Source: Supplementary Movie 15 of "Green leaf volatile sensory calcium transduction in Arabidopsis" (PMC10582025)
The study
The authors expose intact Arabidopsis thaliana plants to airborne compounds like those released by injured plants, and image cytosolic calcium in the leaves, both across whole plants and at the cellular level. One compound used is the six-carbon aldehyde (Z)-3-hexenal (Z-3-HAL).

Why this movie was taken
Other movies use lines in which the sensor is limited to one tissue (guard, mesophyll, vasculature or epidermal cells). This one appears to be the companion with the calcium sensor GCaMP3 driven by the general 35S promoter, so that different cell types can be viewed together. A leaf exposed to Z-3-HAL vapour is filmed with an upright confocal microscope (488 nm excitation, 510–560 nm detection). Green is GCaMP3, brighter when cytosolic calcium rises. Single panel; the printed clock runs from 0 to 238 s in the frames checked. No scale bar is visible in those frames, and the exact moment of vapour application is not labelled.

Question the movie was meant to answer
Does calcium change in the different cells of the leaf during Z-3-HAL exposure, and if so, where and when?

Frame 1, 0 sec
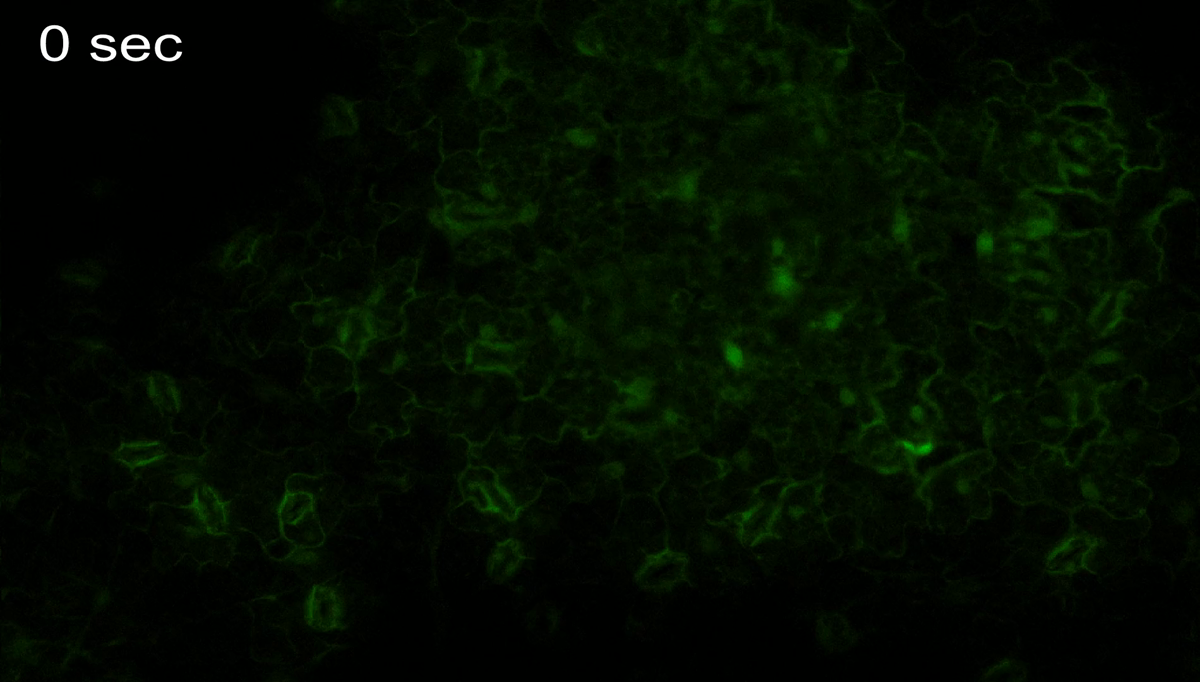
The leaf is at rest, its cells holding cytosolic calcium low, as plant cells normally do by pumping it into the vacuole, the ER and the cell wall space. GCaMP3 driven by 35S is dim nearly everywhere, tracing lobed pavement cells as thin wavy outlines because a large central vacuole presses their cytosol against the wall. Paired guard cells around the stomatal pores stand out more, though at rest this probably reflects their denser cytoplasm or stronger expression rather than higher calcium, since a single-wavelength sensor cannot separate these. The rounded bright bodies could be nuclei, which GCaMP3 may enter, or cells with more sensor; one bright arc in the epidermis may be a cell already raised in calcium. The leaf is curved, so dark margins lie outside the focal plane and say nothing about calcium there.

Z-3-HAL is a volatile that wounded leaves make from membrane lipids. It should reach the interior mainly through stomata, so guard cells and then mesophyll might respond before the cuticle-covered pavement cells. Opening of calcium channels would raise cytosolic calcium and brighten GCaMP3 within seconds. The test is which cells brighten, and in what order; so far no wave or coordinated rise is visible.

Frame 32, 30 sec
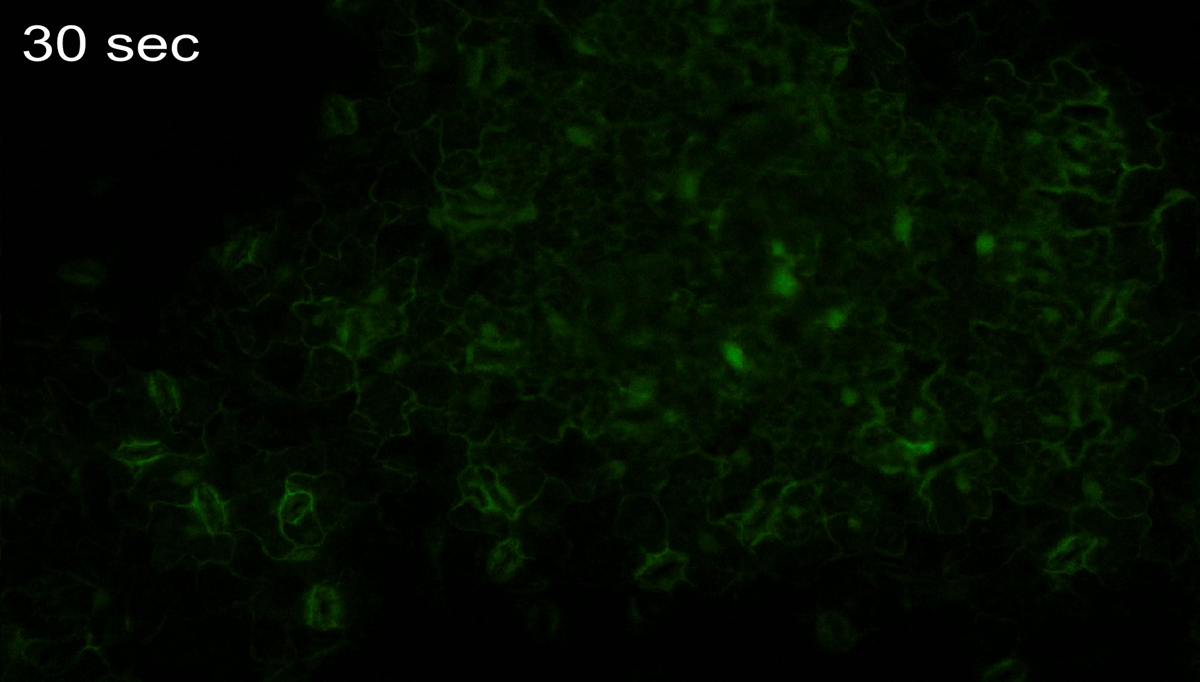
The leaf still holds cytosolic calcium at its resting level 30 seconds in. Guard cells, pavement cells and the deeper tissue keep about the same GCaMP3 brightness, and no rise spreads from the stomata or from cell to cell. Either Z-3-HAL has not yet reached the cells at an effective dose, or the steps between its arrival and channel opening take longer than this. With the application time unmarked, the movie cannot say which.

The one local change is a fall: the bright epidermal arc dims over roughly the first ten seconds and then stays lower. If that cell did begin with raised calcium, its pumps may be clearing it, but streaming cytoplasm or a slight focus shift could dim such a thin strip too. The rounded bright bodies stay bright throughout, which fits sensor-rich nuclei or cytoplasm better than brief calcium spikes. This quiet period gives a baseline for judging any later rise.

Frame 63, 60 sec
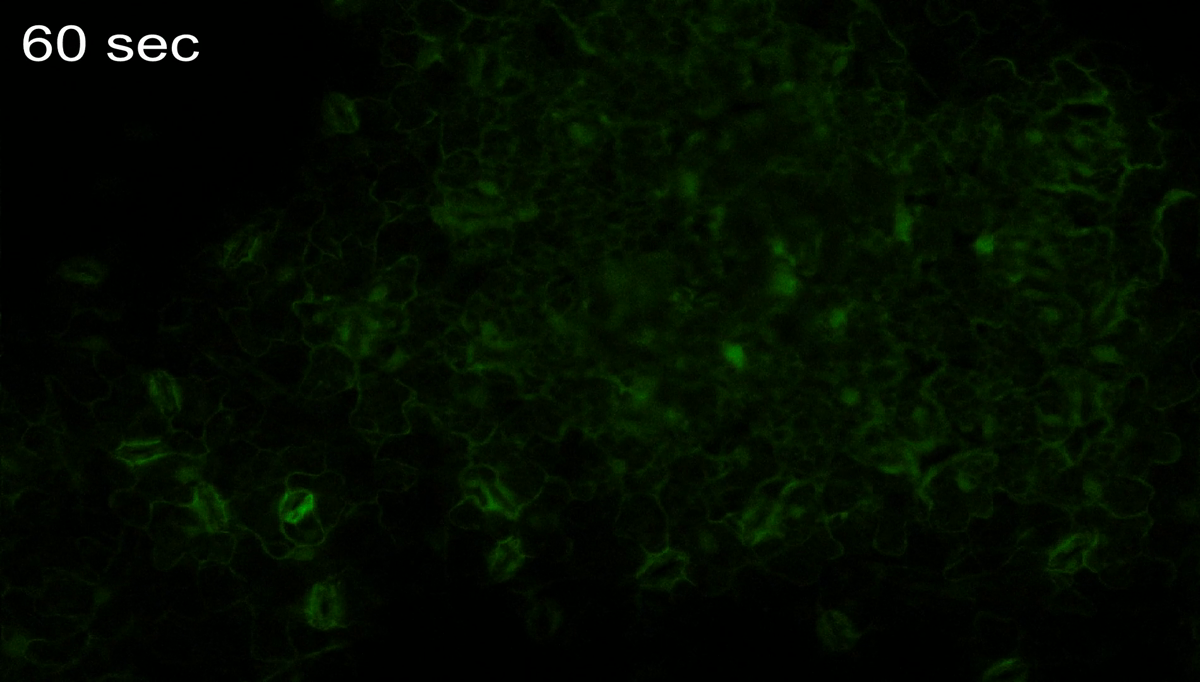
One guard cell near the leaf's lower edge now gives the first clear calcium response, and it does so without its partner. Its GCaMP3 signal starts to rise at about 54 seconds and has roughly doubled by 60, consistent with calcium entering its cytosol through channels in the plasma membrane or an internal store. The sister cell across the pore is still at rest, so each guard cell of a pair can respond on its own. The epidermal cell around them dims slightly, so a small focus shift may contribute, but it would not brighten one sister alone.

Two fainter stomata at the outermost lower margin also brighten by about a third over the last few seconds, so the first cell may be the earliest of several. It may have received Z-3-HAL sooner or be more sensitive; guard cells are also known to make spontaneous calcium transients (PMC13150291), and one cell cannot tell these apart.

Pavement cells and mesophyll stay at baseline. A weak diffuse glow appears in the central tissue, which could be deeper cells or stomata out of focus. The bright epidermal arc keeps fading and several rounded bodies dim modestly; calcium decline or focus drift could explain that.

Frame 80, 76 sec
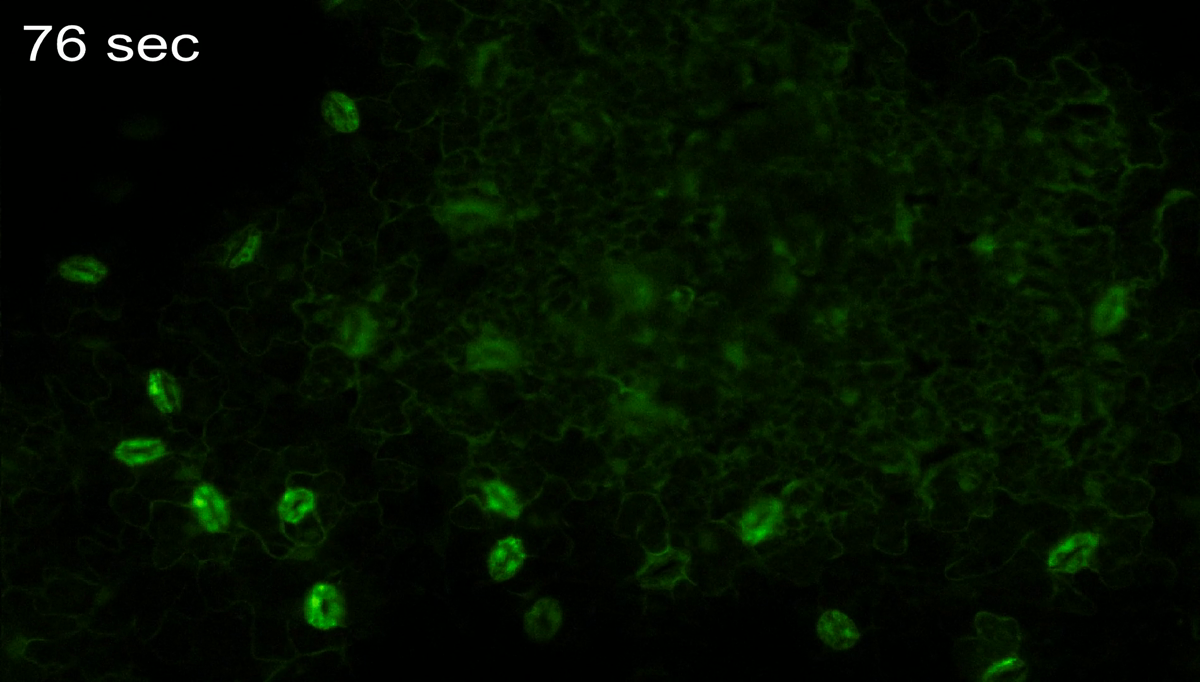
Guard cells across the leaf now raise cytosolic calcium, the first coordinated response. GCaMP3 begins to climb in most pairs between about 60 and 68 seconds, and by 76 most of the stomata in focus are two to four times brighter than at 60; one angular pair near the lower edge still lags. The guard cell that rose first has levelled off and dims slightly, while its sister starts only at about 67 seconds and is now climbing steeply. The two halves of that stoma are thus about 13 to 15 seconds apart, whereas sisters in most other pairs rise within a few seconds of each other.

Most pavement cells between the stomata have barely changed, which argues against a general focus shift and against a wave passing from cell to cell. One small epidermal cell against a stoma at the lower edge is an exception and is already brightening. In most seed plants mature guard cells lack working plasmodesmata to their epidermal neighbours (PMC9917297), so each guard cell probably senses Z-3-HAL directly from the air, with a spread set by local dose or sensitivity.

The central glow strengthens with the guard cells and forms oval patches, more likely stomata out of focus on the curved leaf than mesophyll, whose own rise is not yet clear.

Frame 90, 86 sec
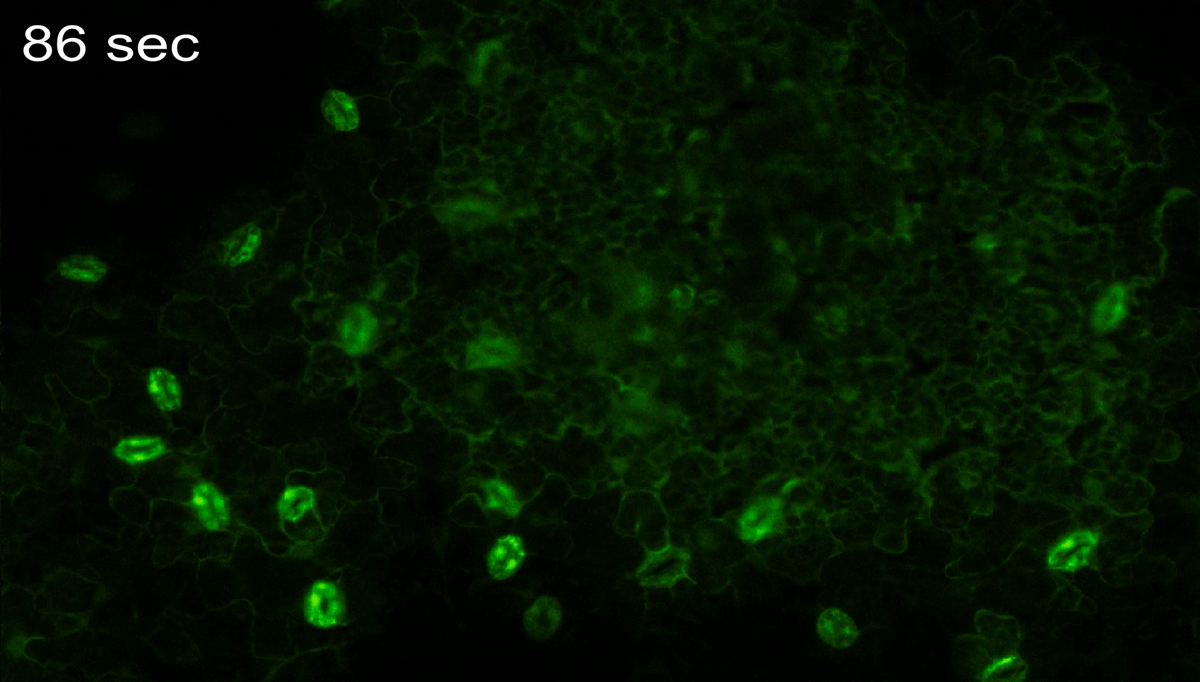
Guard cells are still gaining cytosolic calcium, now more slowly, while the rest of the leaf begins to follow. Most pairs brighten by a further tenth to a half between 76 and 86 seconds, so calcium entry through channels still exceeds removal by pumps; those that rose early are closer to a plateau. The late angular stoma near the lower edge finally climbs, and pairs nearer the middle of the leaf catch up, a stagger that fits each guard cell answering its own dose or sensitivity.

The first clear rise outside the guard cells also falls in this interval. Pavement cell outlines brighten by roughly a third to a half, and the network of cell outlines in the central tissue by about a quarter. Both are still dim in absolute terms, but the change is shared by epidermis and deeper tissue. The leaf shifts slightly and some outlines sharpen, so focus may add a little. No front spreads outward from the stomata, so these cells are probably beginning to respond to the vapour themselves, some ten seconds behind the guard cells or more.

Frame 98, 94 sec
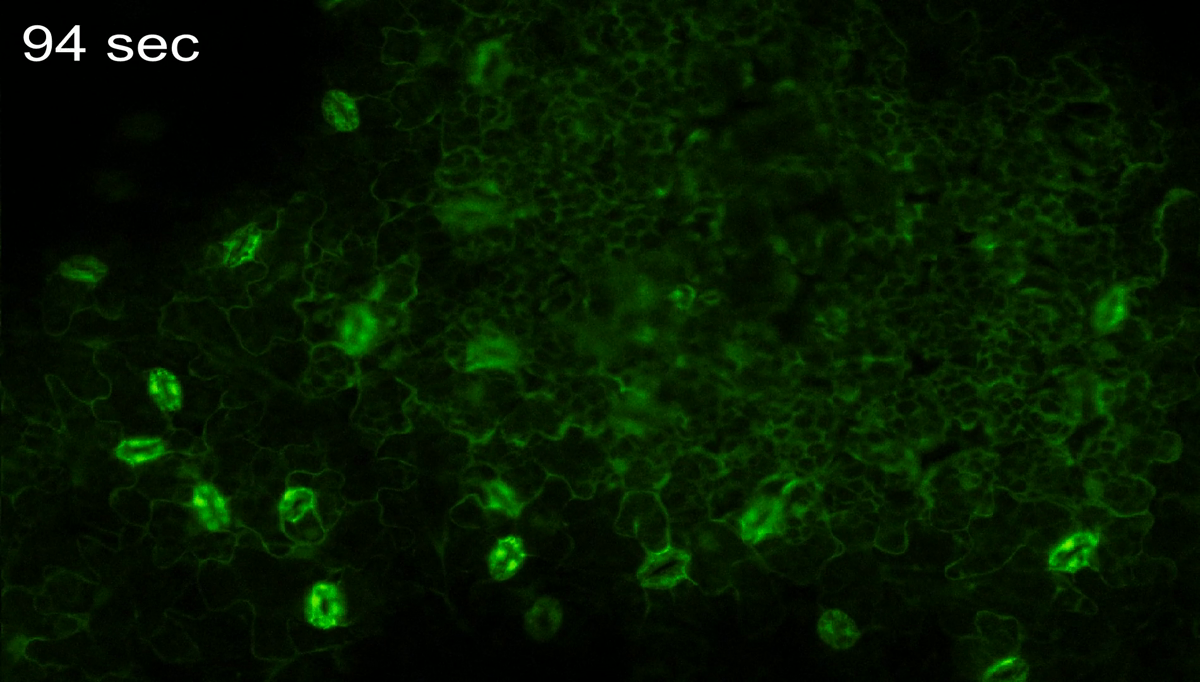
Calcium is now clearly rising beyond the guard cells. Over these eight seconds GCaMP3 gains a third to a half along the lobed pavement outlines, which reach two to three times their resting brightness, and about a quarter in the central tissue. There the signal forms a mesh whose dark gaps are much smaller than a guard cell pair and cluster inside larger rounded outlines. The gaps are most likely chloroplasts, which exclude the cytosolic sensor, so the mesh is thin mesophyll cytosol just under the epidermis, where Z-3-HAL could arrive through stomata and the air spaces.

Guard cells divide into groups. Several pairs near the leaf margin dim by less than a tenth, suggesting that pumps there are starting to match or outpace entry; most others hold; and the late angular stoma brightens by about a third.

Focus drift may add a little, since some outlines also sharpen, but it does not easily explain epidermis and mesophyll brightening together while marginal guard cells beside them dim. The rise appears at similar pace all over the leaf, with no front leaving the stomata, which fits a later direct response to vapour better than a spreading wave.

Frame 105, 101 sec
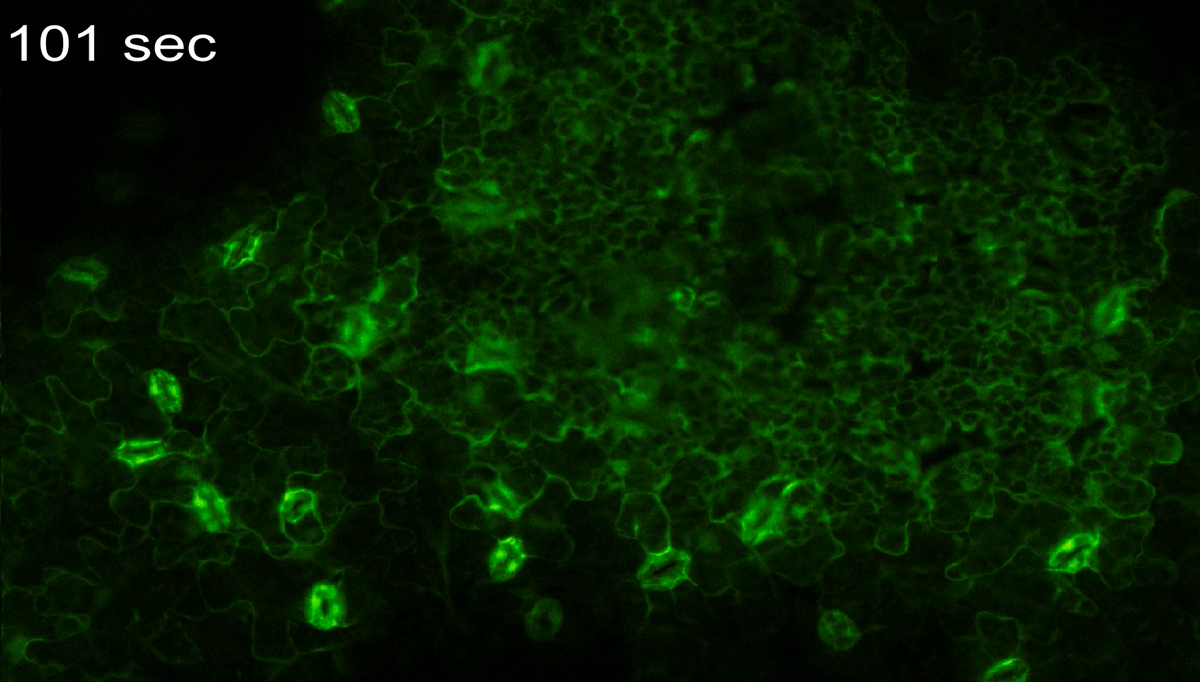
Pavement cells and mesophyll continue a steady, strong calcium rise while most guard cells have reached a plateau. In these seven seconds GCaMP3 gains about a quarter to two fifths along most lobed pavement outlines and about a fifth in the thin mesophyll cytosol around the chloroplast-sized gaps. The rise builds over the whole leaf at similar pace, without a moving front, so these cells are probably each responding to arriving Z-3-HAL rather than relaying a signal from the guard cells.

Most guard cells now change by only a few percent. Some nearer the leaf margin fade by up to about an eighth, most clearly the outermost pairs, which fits pumps returning calcium to the vacuole, ER or wall space, while the late angular stoma is still climbing. All stay well above their resting level, so recovery has barely begun.

A slow tilt or swelling of the leaf could dim marginal stomata while sharpening inner ones, so the marginal fall is the less secure part. The mesophyll pattern stays largely in place as it brightens, so its gain is mostly a real increase in signal rather than new tissue coming into focus.

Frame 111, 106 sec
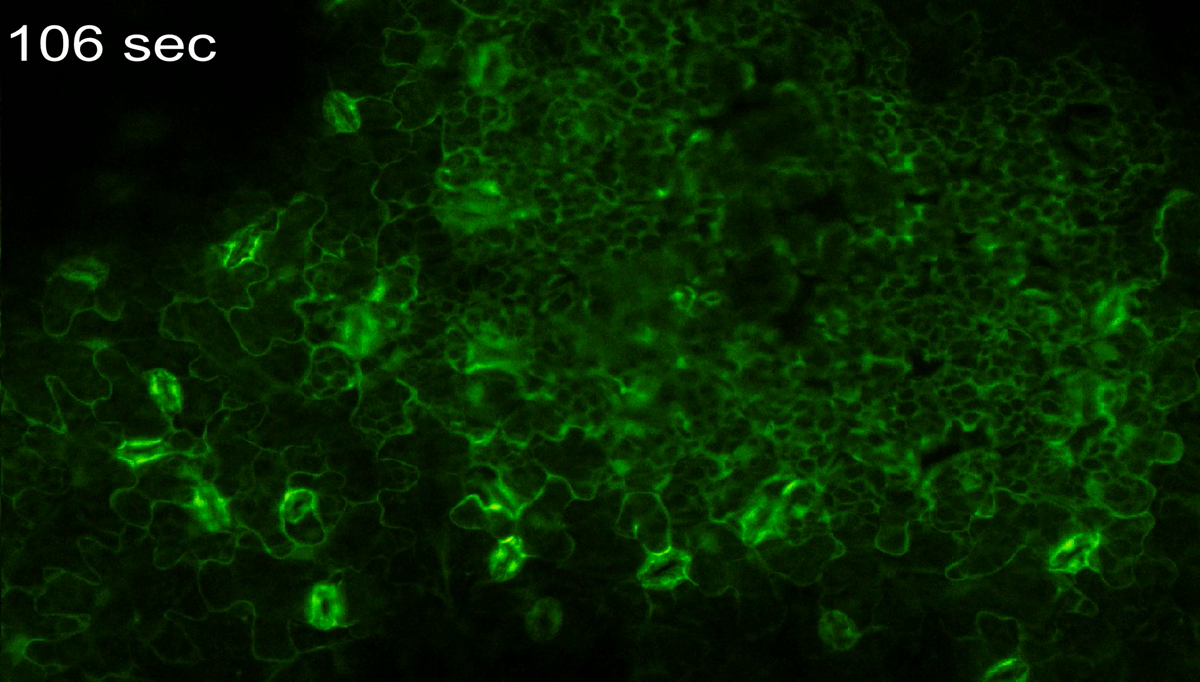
Pavement cells and mesophyll keep raising cytosolic calcium quickly while most guard cells hold. Over these five to six seconds GCaMP3 gains another fifth to third along the lobed outlines and about a sixth in the mesophyll cytosol, which shows no sign of levelling off. Entry through channels therefore still far exceeds removal in both tissues.

The brightest outlines lie in epidermal cells touching two neighbouring stomata near the lower edge, whose shared borders gain as fast as the fastest pavement cells. Those cells may meet more Z-3-HAL near the pores, or guard cells may influence them through the wall space. Pavement cells farther from any stoma rise at nearly the same rate, however, and no front runs outward, so a travelling wave from the guard cells remains unsupported.

Guard cells differ only slightly now: one or two lose up to a tenth, the late angular pair is still gaining, and the outermost marginal pairs recover a little of what they lost. With changes this small, and marginal outlines also sharpening, slight focus drift could account for the differences between pairs.

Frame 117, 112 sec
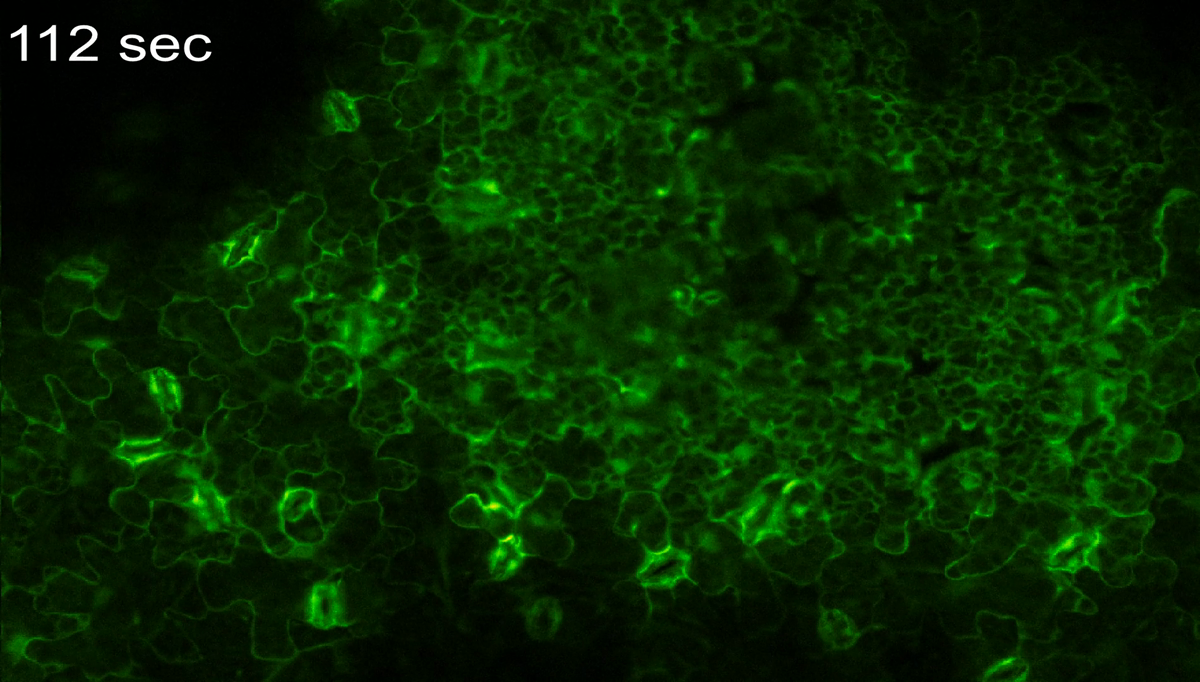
The leaf's calcium rise goes on in epidermis and mesophyll alike. GCaMP3 gains about a fifth along pavement outlines in these six seconds and around a tenth to a fifth in the mesophyll, whose cytosol stands out ever more sharply around its chloroplast-sized gaps. Compared with 86 seconds, both tissues are now roughly two to three times brighter, in a pattern that has mostly stayed in place, so calcium entry there is sustained rather than a brief burst.

One small epidermal cell wedged against a stoma near the lower edge is the brightest of its kind and brightens around its whole outline. It is rising no faster than the pavement cells around it, so what sets it apart is its level: it may meet more Z-3-HAL close to the pore, or its cytosol may simply be thicker. It is probably one of the small stomatal-lineage cells that typically border Arabidopsis stomata.

Most guard cells hold within a few percent. A few fade by up to a tenth, so removal only narrowly exceeds entry in those. No front links one cell to the next.

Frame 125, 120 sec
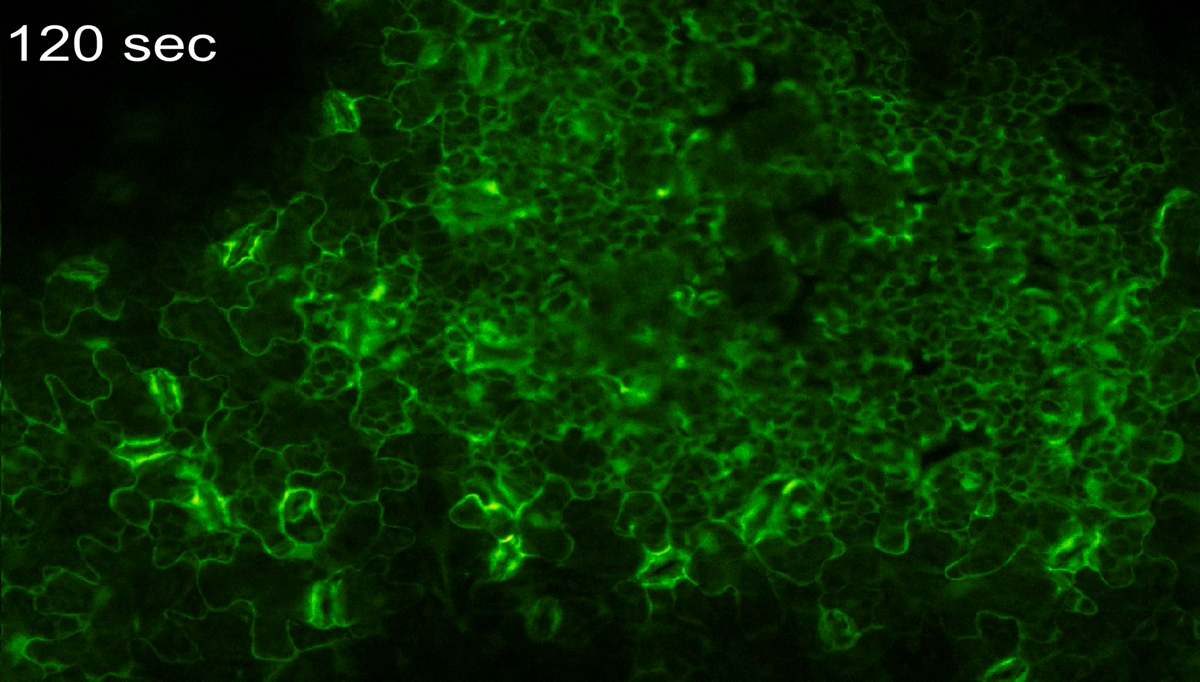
Pavement cells and most mesophyll still gain calcium, but the rise is beginning to slow in places. Over these eight seconds most pavement outlines brighten by a further fifth or so, while some level off; mesophyll patches gain anywhere from a few percent to a fifth. Pumps are therefore catching up with entry in some cells before others.

The small epidermal cell wedged against its stoma near the lower edge is among the first to stop: it is nearly level and close to its peak, with no sign that its calcium passes to its neighbours.

Guard cells are mixed. A few lose about a tenth, including the pair nearest the lower margin that rose strongly earlier, while most stay level and the outermost pairs gain slightly. Bright tissue now surrounds and underlies many stomata and may add its light to theirs, so the apparent guard cell plateau could hide some real decline. The thin mesophyll cytosol around the chloroplast-sized gaps keeps its layout, so focus drift is not the main source of the continuing gain.

